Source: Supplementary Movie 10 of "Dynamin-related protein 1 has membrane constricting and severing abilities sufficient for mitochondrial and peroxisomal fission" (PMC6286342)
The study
The authors ask what Drp1 and dynamin 2 each contribute to mitochondrial and peroxisomal division, using knockout cells and purified proteins on artificial membrane tubes.

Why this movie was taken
It belongs to the cell-free part, on how Drp1 acts on a membrane. Lipid tubes (cardiolipin and DOPC with a trace of Texas Red lipid) lie on a passivated coverslip. Purified human Drp1, an equal mix of untagged and C-terminally GFP-tagged protein (Drp1±GFP), was first assembled on the tubes with the non-hydrolysable GTP analogue GMP-PNP; GTP was then flowed in. Green reports Drp1±GFP, red the tube membrane. The two panels are the two channels of the same small region, one above the other. The supplement says Drp1 is on top, but the frames appear to have red on top, so go by colour. Widefield fluorescence, 100× objective; 41 frames, 0.1 s apart, about 4 s if every frame is kept. The time of GTP arrival and the scale are not given.

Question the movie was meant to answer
After GTP is added, what happens to the Drp1 assembly and to the tube, and how do any changes in the two channels line up in position and time?

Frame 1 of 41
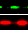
Drp1 is the dynamin-family GTPase that cells recruit to mitochondria and peroxisomes to divide them. Here it is isolated with its substrate, a cardiolipin-containing lipid tube that stands in for an organelle's membrane neck. In other work, Drp1 dimers bind cardiolipin and, with nucleotide, polymerise into helical collars that squeeze the membrane. GTP hydrolysis then drives conformational changes that tighten the collar and also loosen it into subunits. GMP-PNP supports assembly but blocks hydrolysis, so adding GTP tests whether turnover merely constricts the tube, dismantles the collar, or cuts the membrane.

At this point Drp1 has built a compact scaffold that is holding a stretch of tube narrow. The central Drp1-GFP patch lies over the segment where Texas Red lipid is faintest, between two wide, bright bulges with little Drp1. Two more scaffolds, at the edges of the field, also sit where the bulges taper. Because a thinner tube carries less labelled lipid per unit length, the dim segment reports constriction, and the lipid displaced from it probably fills the bulges. Faint lipid signal still bridges the segment, so the tube appears constricted but uncut. The bulges look saturated, so the degree of narrowing cannot be measured from brightness, and one frame cannot show whether GTP has arrived.

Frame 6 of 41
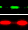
The Drp1 scaffold is holding steady: over about half a second the central Drp1-GFP patch keeps its length and position, and the tube beneath it stays narrow, with faint Texas Red lipid still linking the two bulges. The bulges neither swell nor retract, so there is no sign of lipid flowing in or out of the constricted segment, or of a cut.

A GMP-PNP-locked collar would look like this, but so could one that already has GTP and has tightened without yet cutting. In the paper's recording of GTP addition to preassembled Drp1 (Supplementary Movie 8), the coated segments thin over roughly ten seconds and then stay thin for about a minute before the tube breaks. Steadiness over half a second therefore cannot tell whether GTP has arrived. The weak Drp1 signal over the bulges flickers from frame to frame without a trend. It could be small, loosely bound oligomers or merely noise, and it is not evidence that the scaffold is growing or shedding subunits.

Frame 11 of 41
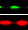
The Drp1 scaffold still holds the tube constricted, now for about a second in all. Drp1-GFP covers the same segment, dim Texas Red lipid still bridges it at its starting brightness, and neither bulge has clearly gained or lost membrane. The outline of the patch ripples and one end is fainter in this frame, but similar changes come and go from frame to frame, so they do not show that the collar is losing subunits from its end.

This steadiness means that any GTP turnover so far is neither breaking the polymer nor measurably thinning the membrane beneath it. It does not show that the scaffold is still locked by GMP-PNP, because a tightened collar could also wait in this state, and exchange of subunits at constant total would be invisible. The total Drp1 signal drifts down only slowly, as bleaching alone could cause. The stable interval serves as a baseline: a step loss of Drp1, or lasting thinning of the lipid bridge, would stand out from this flicker.

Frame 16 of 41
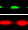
The membrane begins to thin beneath a Drp1 scaffold that is still continuous, about 1.4 to 1.5 seconds into the movie. Drp1-GFP still spans the whole constricted segment, and the fainter end seen earlier recovers and fades again, so it was not the start of disassembly. Texas Red lipid, steady until now, drops by about a tenth and then by about a sixth, mainly in the half of the bridge nearer the rounder bulge. Both values lie below every earlier frame.

This is what tightening of the collar would do if GTP hydrolysis were pulling its turns closer before they part, but GTP's role is inferred. A slight shift of the rounder bulge away from the constriction may add to the dimming. The bridge is still continuous and neither bulge has recoiled, so there is no fission yet. Two low frames alone are also weak evidence that the thinning will last.

At the far end of the rounder bulge, the neck under another scaffold brightens with lipid by roughly a quarter to a third, where Drp1 has been falling since the start. That neck may be opening as its weaker coat loosens, although the bulge's small shift could contribute.

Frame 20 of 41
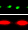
The Drp1 scaffold splits and the tube very probably severs beneath it, after a short spell of thinning. At 1.6 and 1.7 s the lipid bridge stays about a fifth and a sixth dimmer than its steady level, continuing the dip of frames 15 and 16, while Drp1-GFP remains continuous. At 1.8 s the coat breaks into pieces and the bridge fades further. By 1.9 s two compact Drp1 clusters flank a gap, and the bridge has lost about three fifths of its lipid signal.

Membrane thinning thus leads the visible break in the coat by about 0.3 to 0.4 s, as expected if the collar tightens first. The coat then parts before the last lipid goes: faint stubs still project into the gap where Drp1 is undetectable. In dynamin–amphiphysin helices, GTP likewise gathers protein into clusters and the cut falls on bare membrane between them [PMC5780043]; this may be similar. A tether too thin to detect cannot be excluded.

About a quarter of the coat's Drp1 signal disappears within these two frames, so subunits probably leave as it splits. Most Drp1 nevertheless stays in the two clusters. The elongated bulge begins to draw back with its cluster, while the rounder bulge barely moves, which fits release of a tube under tension with unequal anchoring. At the far end of the elongated bulge Drp1 halves while lipid rises; that scaffold is loosening or being carried out of view.

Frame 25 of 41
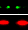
The tube now looks fully severed, with Drp1 still coating both cut ends. The faint lipid stub left at frame 20 shrinks into the elongated bulge over the next 0.1–0.2 s, and no Texas Red lipid is visible in the gap afterwards. The gap staying dark strengthens the case for fission over extreme thinning, although a tether below detection remains possible. The membrane recoils most between frames 20 and 21; the end then holds nearly still, as expected once released tension has relaxed and surface attachment or the remaining coat resists further retraction.

The Drp1 cluster on that side follows the retreating membrane and ends up over its blunt tip, while its partner stays on the rounder bulge. Both keep a steady Drp1 signal in this interval, so the loss of about a quarter of the coat was confined to the moment of splitting and the cut did not need wholesale disassembly.

The scaffolds at the outer ends of the two bulges, by contrast, go on losing Drp1. The one beyond the elongated bulge is down to about a quarter of its starting signal and the other is nearly absent, while lipid at both places is brighter than at the start. The neck beyond the rounder bulge is probably widening as its coat disassembles, without a cut; beyond the elongated bulge, recoil may also have carried the scaffold out of view.

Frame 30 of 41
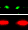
The severed ends stay apart and still carry Drp1: no Texas Red lipid returns to the gap over this half second, which by now has stayed dark for about a second. That favours a completed cut, since a surviving tether could have drawn lipid back and re-thickened.

The two coats now behave differently. On the elongated bulge, the Drp1 cluster creeps back from the blunt tip while the membrane edge barely retracts, so the coat is shifting or rearranging over the membrane rather than simply being carried by it. Its total Drp1 signal does not fall, which argues against the apparent movement being subunit loss from the gap-facing side; a collar remnant may be tilting or sliding as the end relaxes. On the rounder bulge, Drp1 stays over a dim, tapered end, which it is probably still holding narrow.

The outer necks of both bulges take in more lipid at about 2.5 to 2.6 s, as Drp1 there stays far below its starting level despite brief flickers. The tapers at the cut do not brighten with them, so this is probably membrane flowing into necks whose scaffolds have loosened rather than a change of focus. A very faint Drp1 speck crosses the detection limit in the gap for two frames without lipid; it could be a released oligomer or noise.

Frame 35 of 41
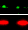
The two severed ends now lose their Drp1 caps in different ways. On the elongated bulge, the cluster moves nearly its own length away from the cut while the membrane tip stays put, more than half of it in a single 0.1 s step between frames 30 and 31. Loss of subunits from the gap-facing side cannot explain this, because Drp1 now covers membrane that was nearly bare and the cluster's total signal is unchanged. The cluster also sits slightly off the tube axis over visibly wide membrane, so it is probably no longer a tight collar but a remnant slipping or rolling along the surface. A faint Drp1 piece stays near the tip.

On the rounder bulge, Drp1 barely moves but loses about 40% of its signal, mostly from its gap-facing side, chiefly between 3.1 and 3.4 s. The dim lipid taper beneath it shortens in the same frames. This fits partial disassembly letting a narrowed stub relax into the bulge. Bleaching or a general loss of focus would have dimmed the other cluster too, and mere compaction would have kept the total; a local tilt of this end out of focus is harder to exclude. Marked Drp1 loss here therefore follows the cut by just over a second. The gap stays dark, which further supports fission.

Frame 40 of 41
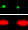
The severed tube has settled into two separate ends, each keeping a compact Drp1 remnant. No Texas Red lipid has returned to the gap for about two seconds, and neither membrane tip moves, so fission remains the best reading.

On the elongated bulge, the Drp1 cluster all but stops migrating and keeps most of its signal. It therefore probably remains bound to the membrane rather than diffusing freely. The faint Drp1 piece near that tip fades to background and only flickers after that, perhaps as a small oligomer releases.

On the rounder bulge, the Drp1 cluster stays narrower and at little more than half the signal it had just after the cut, with no recovery beyond flicker. The loss seen by frame 35 was thus lasting, but it has stopped, leaving a stable remnant on a shortened lipid taper.

Overall, the coat splits as the tube is cut, about a quarter of its Drp1 goes at that moment, more leaves one end later, and much outlasts the cut. Complete disassembly is thus not needed for fission here. GFP-tagged Drp1 can form oligomers that resist disassembly [PMC7479153], so the half-tagged mix may overstate how long remnants last, and GTP's role is inferred from the protocol.

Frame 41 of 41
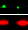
The severed tube does not visibly change in the last 0.1 s: no Texas Red lipid spans the gap, both membrane tips hold their positions, and each end keeps its Drp1 cluster. The cut has therefore lasted to the end of the movie, about two seconds, with no sign of the ends rejoining.

On the elongated bulge, the Drp1 cluster spreads slightly at its base and shifts a little toward the tip, where the faint separate piece is no longer distinct. A remnant wobbling on the membrane could do this, but the change is no larger than earlier flicker, and release of the faint piece as an oligomer remains unproven. The cluster on the rounder bulge keeps its reduced size and brightness, which argues against continuing rapid disassembly there. Whether these remnants are still hydrolysing GTP cannot be told from their fluorescence.

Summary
Drp1 polymerises on membrane in its GMP-PNP-bound state, and hydrolysis of added GTP can change or dismantle the polymer. From 0 to about 1.3 s (frames 1–14), a Drp1 scaffold holds a segment of lipid tube narrow and steady between two wide bulges. From 1.4 to 1.7 s (frames 15–18), Texas Red lipid in that segment falls by about a sixth, and stays low, under a coat that is still continuous. At 1.8–1.9 s (frames 19–20) the coat breaks in two, losing about a quarter of its Drp1 signal, and the lipid bridge disappears by 2.0 s. The elongated bulge recoils with one Drp1 cluster; the rounder bulge keeps the other. The gap stays dark until 4.0 s, so the tube was very probably severed. After the cut, the cluster on the elongated bulge moves away from the tip at nearly constant signal, mostly by 3.4 s. The other loses almost half its Drp1 between about 3.1 and 3.5 s, as the lipid stub beneath it shortens, then holds.

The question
The movie answers this largely. Drp1 and lipid separate at the same place, within the coat rather than at its edge. The order is: thinning under an intact coat, splitting of the coat with partial Drp1 loss, then loss of the last lipid, which still projects as bare stubs at frame 20. Thinning leads the split by 0.3–0.4 s; the last two steps are about one frame apart, so their order is less secure. Frames 25–41 show Drp1 on both ends of a lasting gap, so complete disassembly is not required, although partial, local loss accompanies the cut. By contrast, in Supplementary Movie 9 the tube breaks at a scaffold's edge and the coat shows no step loss. Saturated bulges prevent converting brightness to tube width, and a tether below detection remains possible. Without the GTP arrival time or a no-GTP control, this movie alone cannot prove that hydrolysis caused the break. In Supplementary Movie 8, GTP deepens the constrictions within tens of seconds and a cut comes about a minute later, so this clip probably begins after GTP has arrived.

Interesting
First, the scaffold beyond the rounder bulge loses most of its Drp1 while its neck fills with lipid, starting at about 1.4 s and increasing at 2.4–2.5 s, with no cut. A weaker scaffold may relax instead of cutting. The far end of the elongated bulge changes similarly, but recoil confuses it. I am fairly sure of the Drp1 loss and the brightening, less of their cause; a wider field with unsaturated two-channel imaging would test it.

Second, one cluster keeps its Drp1 and moves away from the cut over wide membrane, partly in one 0.1 s step, while its partner stays and disassembles. I am confident of the difference; whether the first slides or rolls is a guess. Sparse single-molecule labelling could distinguish these. GFP-tagged Drp1 can resist disassembly [PMC7479153], so remnants may last longer here than untagged ones would.

Third, recoil is strongly one-sided, suggesting stored tension and unequal anchoring. I am fairly sure of the recoil. Tension might help the cut, but this is speculative; laser-cutting uncoated tubes and repeating the GTP assay at controlled tension would test it.

